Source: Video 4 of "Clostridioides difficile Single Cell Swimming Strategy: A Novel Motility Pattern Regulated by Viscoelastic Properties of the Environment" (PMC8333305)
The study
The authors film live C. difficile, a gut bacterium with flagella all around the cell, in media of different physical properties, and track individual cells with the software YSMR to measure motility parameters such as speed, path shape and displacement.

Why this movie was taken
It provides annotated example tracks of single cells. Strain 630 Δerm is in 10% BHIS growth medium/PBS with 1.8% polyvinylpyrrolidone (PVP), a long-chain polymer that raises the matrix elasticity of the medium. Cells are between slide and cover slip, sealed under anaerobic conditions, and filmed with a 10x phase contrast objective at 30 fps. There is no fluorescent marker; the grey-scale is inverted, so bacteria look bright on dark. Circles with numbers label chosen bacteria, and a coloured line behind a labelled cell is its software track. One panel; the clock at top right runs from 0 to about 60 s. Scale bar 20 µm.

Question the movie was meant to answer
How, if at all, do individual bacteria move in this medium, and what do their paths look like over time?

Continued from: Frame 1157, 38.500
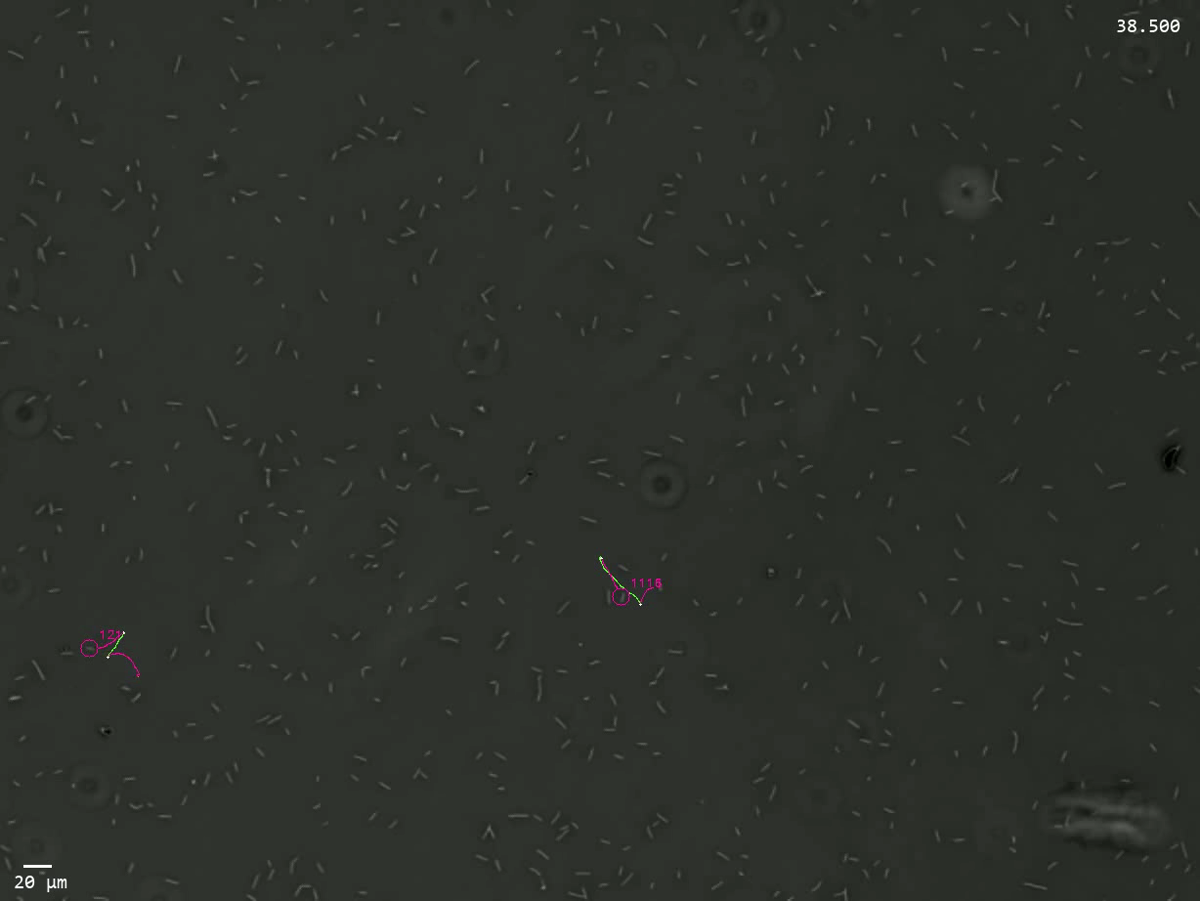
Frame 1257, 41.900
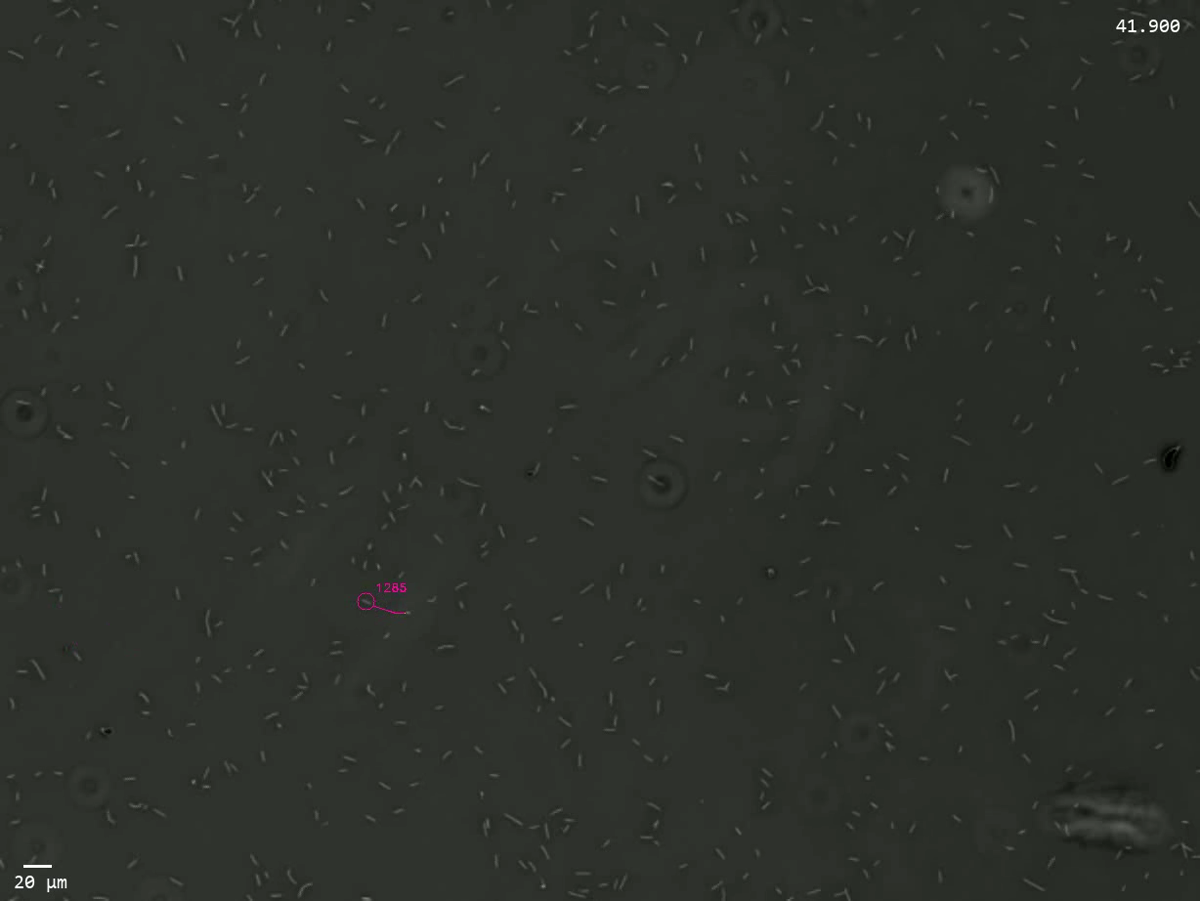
Cell 121 settles into a long run after its two quick switches. It swims another 30 µm or so at about 14 µm/s until roughly 40.8 s, with no pause or reversal, so its flagella probably keep pushing as one unit. This leg has now lasted over 4.5 s, against about 2 s for the leg before it, so run length varies widely within a single cell. The rod turns with its path, and the whole leg sweeps through well over a right angle. It keeps the handedness opposite to the first arc, so the changed steering was a lasting state, as a new distance from the glass or a new bundle position would give. The cell ends about 70 µm from its start.

Newly labelled cell 1285 covers about 30 µm at a similar speed, bending gently in the same sense as 121's last leg, without reversing. The final halts of 1116 and 121 precede their labels vanishing, so they are probably annotation ends.

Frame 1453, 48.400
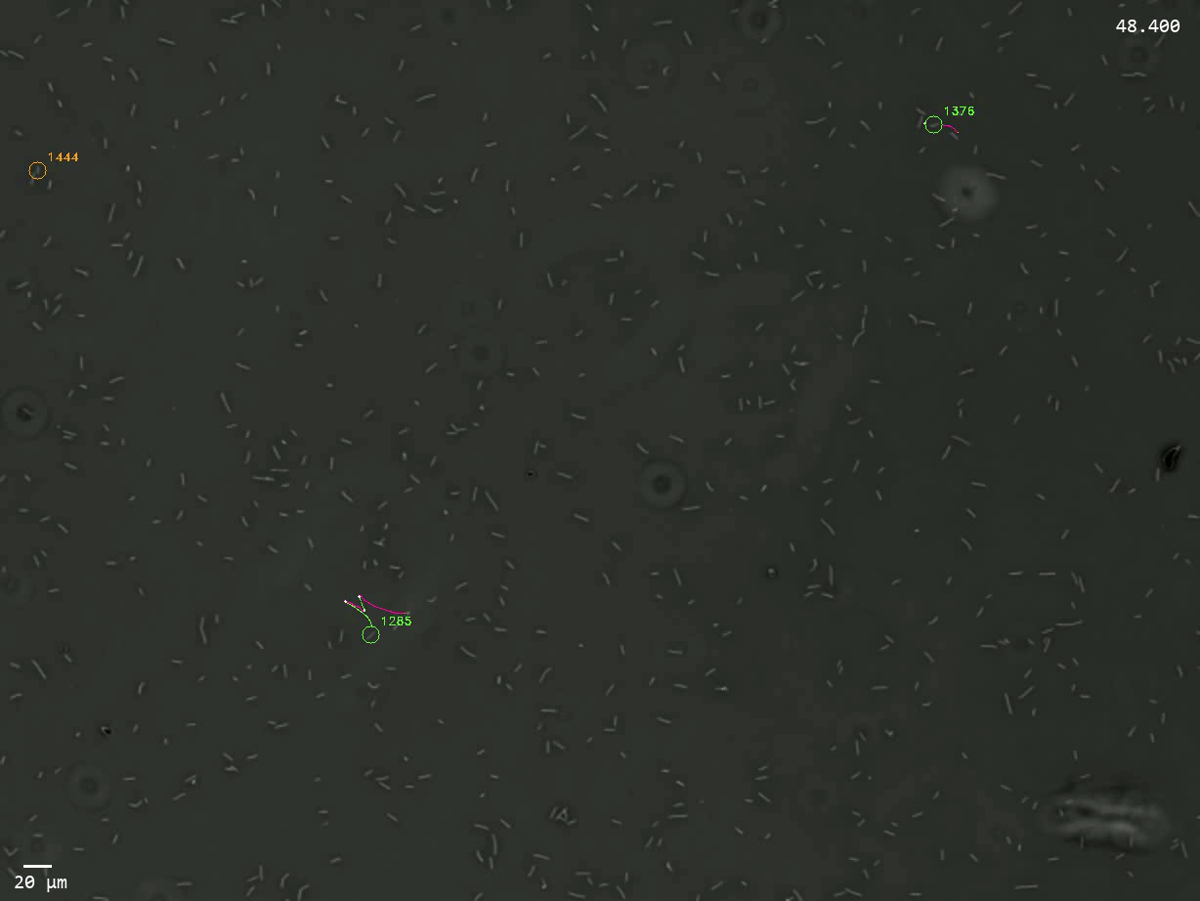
Cell 1285 goes from a steady run to three direction changes in about 3 s, then runs steadily again, so switches can cluster within one cell as they did in 121. It slows near 43 s while its rod swings, backs off about 11 µm at an angle, and turns again around 44 s with another swing. It then swims some 15 µm before a third switch between 45.1 and 46.2 s. These short legs suggest repeated loosening and re-forming of the flagellar bundle, with the body rotating while thrust is weak.

The last leg differs: it first retraces, then curves away for about 33 µm in all, at roughly 12–13 µm/s. It bends in the same sense as the first leg, again compatible with a bundle changing poles without motor reversal. Nearly 100 µm of swimming leaves 1285 only about 30 µm from its start.

Newly tracked 1376 swims some 25 µm, then reverses around 47–48 s and has retraced about 7 µm. Cell 1444's path is still too short to judge.

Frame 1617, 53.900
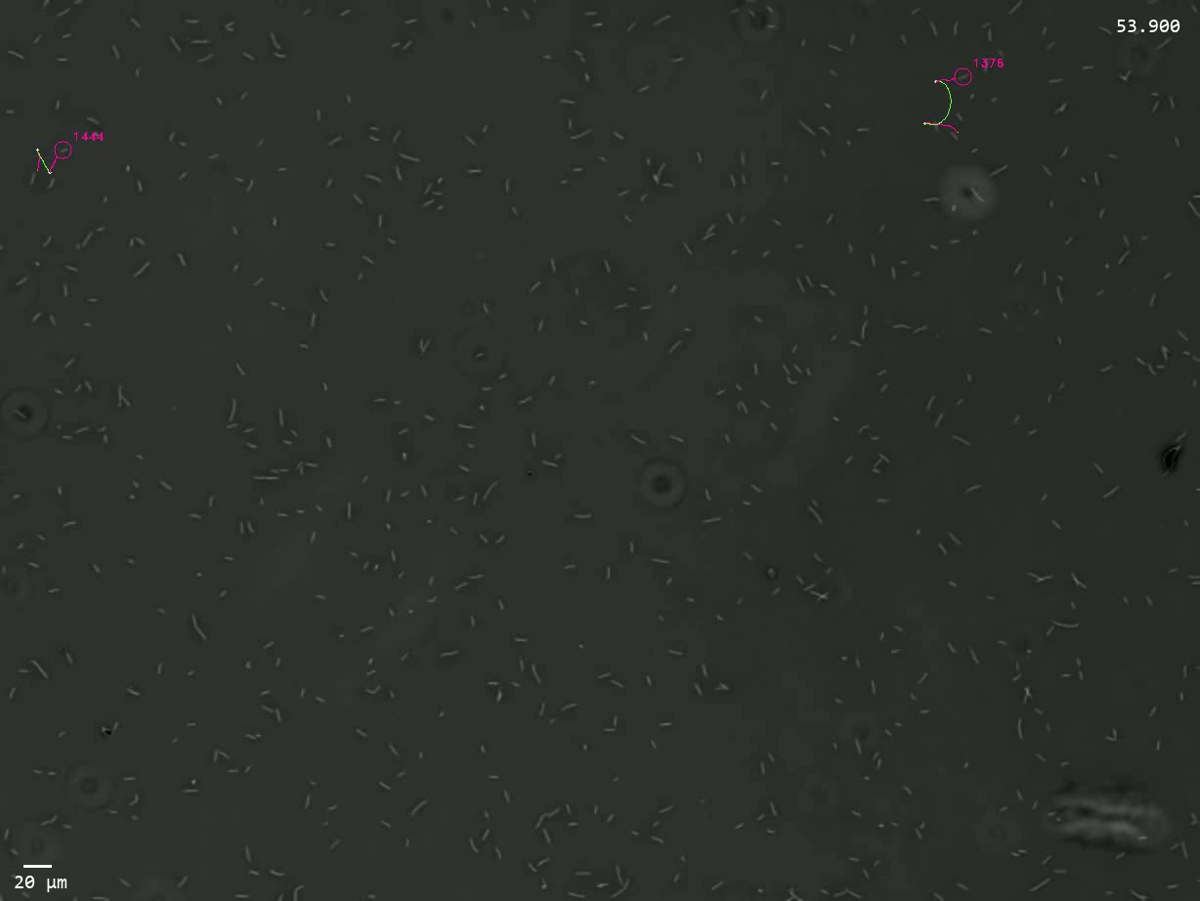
Cells 1376 and 1444 both keep alternating thrust direction, with different results. Cell 1376 runs on from its reversal at about 12–14 µm/s, but soon leaves its old line and sweeps a half circle about 30 µm across, so only the start of this leg was a retrace. It reverses again near 52 s without a U-turn and backs out about 20 µm, nearly straight. Steering therefore changes along with thrust direction, perhaps because the cell moves away from the glass or its flagellar bundle re-forms differently.

Cell 1444 switches near 50 and 52 s. It swims legs of roughly 15–20 µm, about 30° and then 60° off a clean retrace, and ends some 23 µm from its start after about 55 µm of swimming. At the second switch its rod rotates by about 45° while thrust is weak, so each near-cancellation still leaves some sideways gain.

Cell 1285 advances about 10 µm more, slows near 49.5 s and reverses a fourth time. Its annotation ends at 49.9 s, just as the switch begins, but the rod goes on to back out of the stationary circle. Speeds remain similar after nearly 54 s.

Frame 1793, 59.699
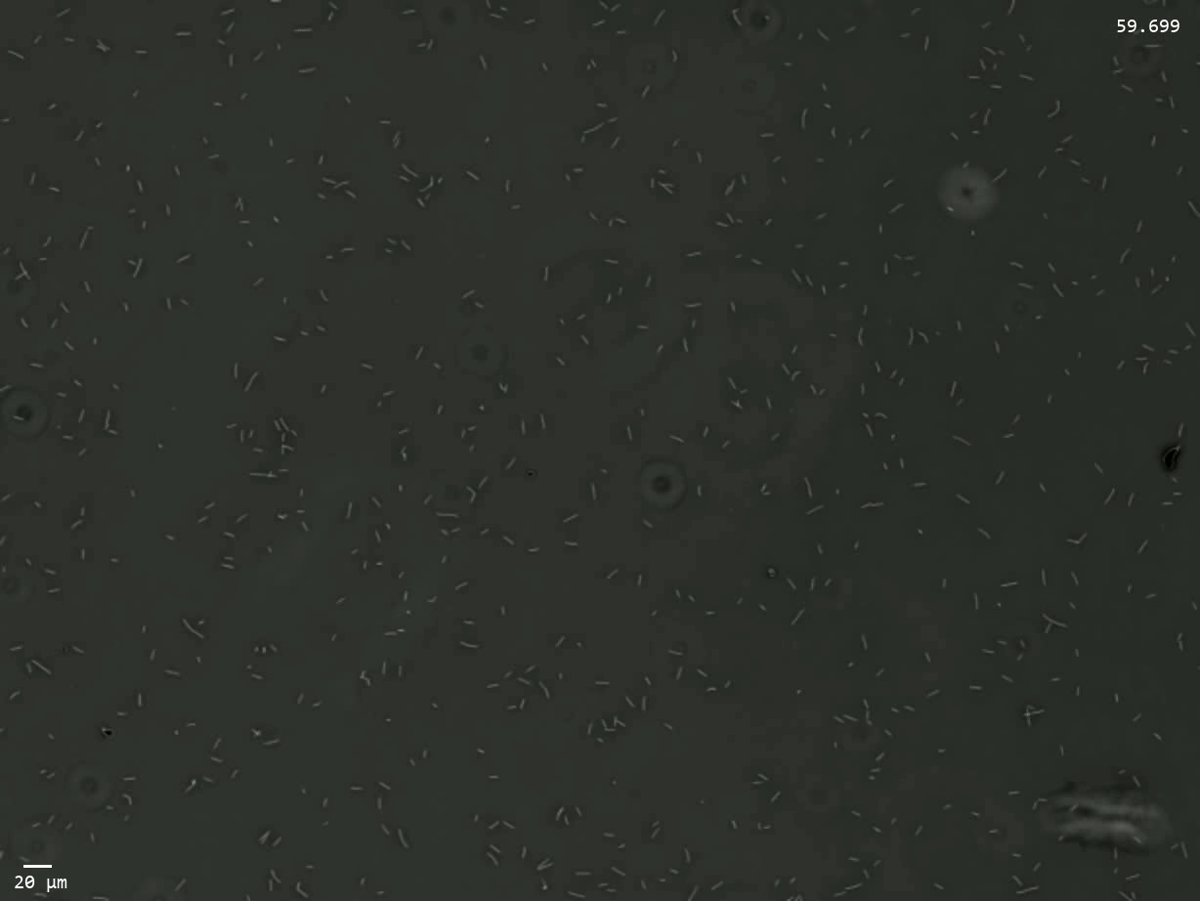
Cell 1444 swims one more sustained run, then turns back after tipping on end. It travels roughly 28 µm at about 14 µm/s on an arc that swings it through about a right angle, and nearly stops between 55.8 and 56.8 s. During the stop the rod shrinks to a round spot, as a rod seen end-on would, then lies down again along a new axis and moves off about 10 µm at an angle to its path. Probably the flagellar bundle loosened and re-formed after the body had rotated out of the plane of view; which pole leads afterwards cannot be told, so this switch is not a certain reversal. About 95 µm of swimming leaves it some 30 µm from its start. Cell 1376 adds about 11 µm before its marker freezes. That marker's halt, and 1444's last one, where the circle looks empty, are annotation ends.

Unlabelled rods still swim as fast at almost 60 s as at the start, with about three in five covering more than 5 µm in a second, so energy for swimming has not run out. The chosen cells alternate curved runs with imperfect reversals, trading much of their thrust for local exploration. Whether PVP causes this pattern requires comparison with medium lacking the polymer, and whether motors reverse or bundles change poles requires visible flagella.

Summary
Vegetative C. difficile rods swim by pushing along their long axis, probably with bundled peritrichous flagella that phase contrast cannot show. At this scale drag stops a cell almost at once when thrust fails, so each pause or reversal reports a change in flagellar drive. Twelve cells were tracked for 10 s each, mostly running at about 10–15 µm/s. From 0 to 9.7 s, cell 92 swam a 40 µm circle, then left it nearly straight. Cell 410 backed out at about 4.6 s and switched again near 8 s with its body tilted. Cells 477, 804 and 351 reversed at 11–12 s and again by 17 s. Cells 373, 69, 1116 and 121 switched direction between 23 and 36 s, and 1285, 1376 and 1444 between 42 and 57 s. Backward legs usually left the old line, so zigzags brought modest net displacement: 804 swam over 100 µm to end about 45 µm away. Swimming did not run down: about three in five rods covered more than 5 µm in a second at the start, middle and end.

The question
The movie shows clearly that individual cells actively swim in 1.8% PVP. Runs are straight to curved, broken by a brief stop and a reversal without a U-turn, then a near retrace or an angled exit. Frames at 9.7 s (410's cusp, 92's circle), 18.5 s (zigzags of 804 and 351) and 38.5 s (121 and 1116) show this best. Eleven of twelve tracked cells switched direction. Unlabelled rods do the same: of those swimming throughout a 10 s stretch, over 90% turned back at least once, typically about four times, so the chosen cells have rather long runs. About a fifth of rods barely moved. This movie has no polymer-free control, but companion movies of the strain suggest that PVP matters: rods only jiggled and drifted without PVP (in full-strength BHIS) or at 0.4%, whereas about nine in ten swam at 3.2%. Earlier work by this group likewise found long runs only with PVP or mucin (PMC10098170).

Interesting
First, the body does not turn around at a switch. At nearly every tracked switch the rod could be followed through the stop: the pole that led then trailed, after the axis had swung by anything from a few degrees to over 60°. Sideways exits such as cell 69's are thus reversals along a swung axis, not E. coli-like tumbles; only 1444's last switch, made end-on, is unclear. Motors may reverse, or the bundle may re-form at the other end, as in E. coli without motor switching (PMC7326100). Fluorescently labelled flagella filmed at high speed, plus chemotaxis-signalling mutants, could separate these.

Second, turning handedness can persist across a reversal (477, 373) or flip (410). Among unselected runs, left and right bends are equally common. E. coli near a solid wall circles in one sense (PMC4438609), so wall drag alone would need both glass surfaces, or both motor rotations; a bent body is another option. I am only moderately sure walls contribute. Three-dimensional tracking in shallow and deep chambers, with flagella labelled, would test it.

Third, run length varies widely: 92 ran 10 s without switching, 121 about 2 s then over 4.5 s, and 1285 switched three times in about 3 s. Switching may be random, or depend on each cell's signalling state; confidence is low. Long, unselected tracks could compare variation within and between cells, across PVP concentrations and chemotaxis mutants.

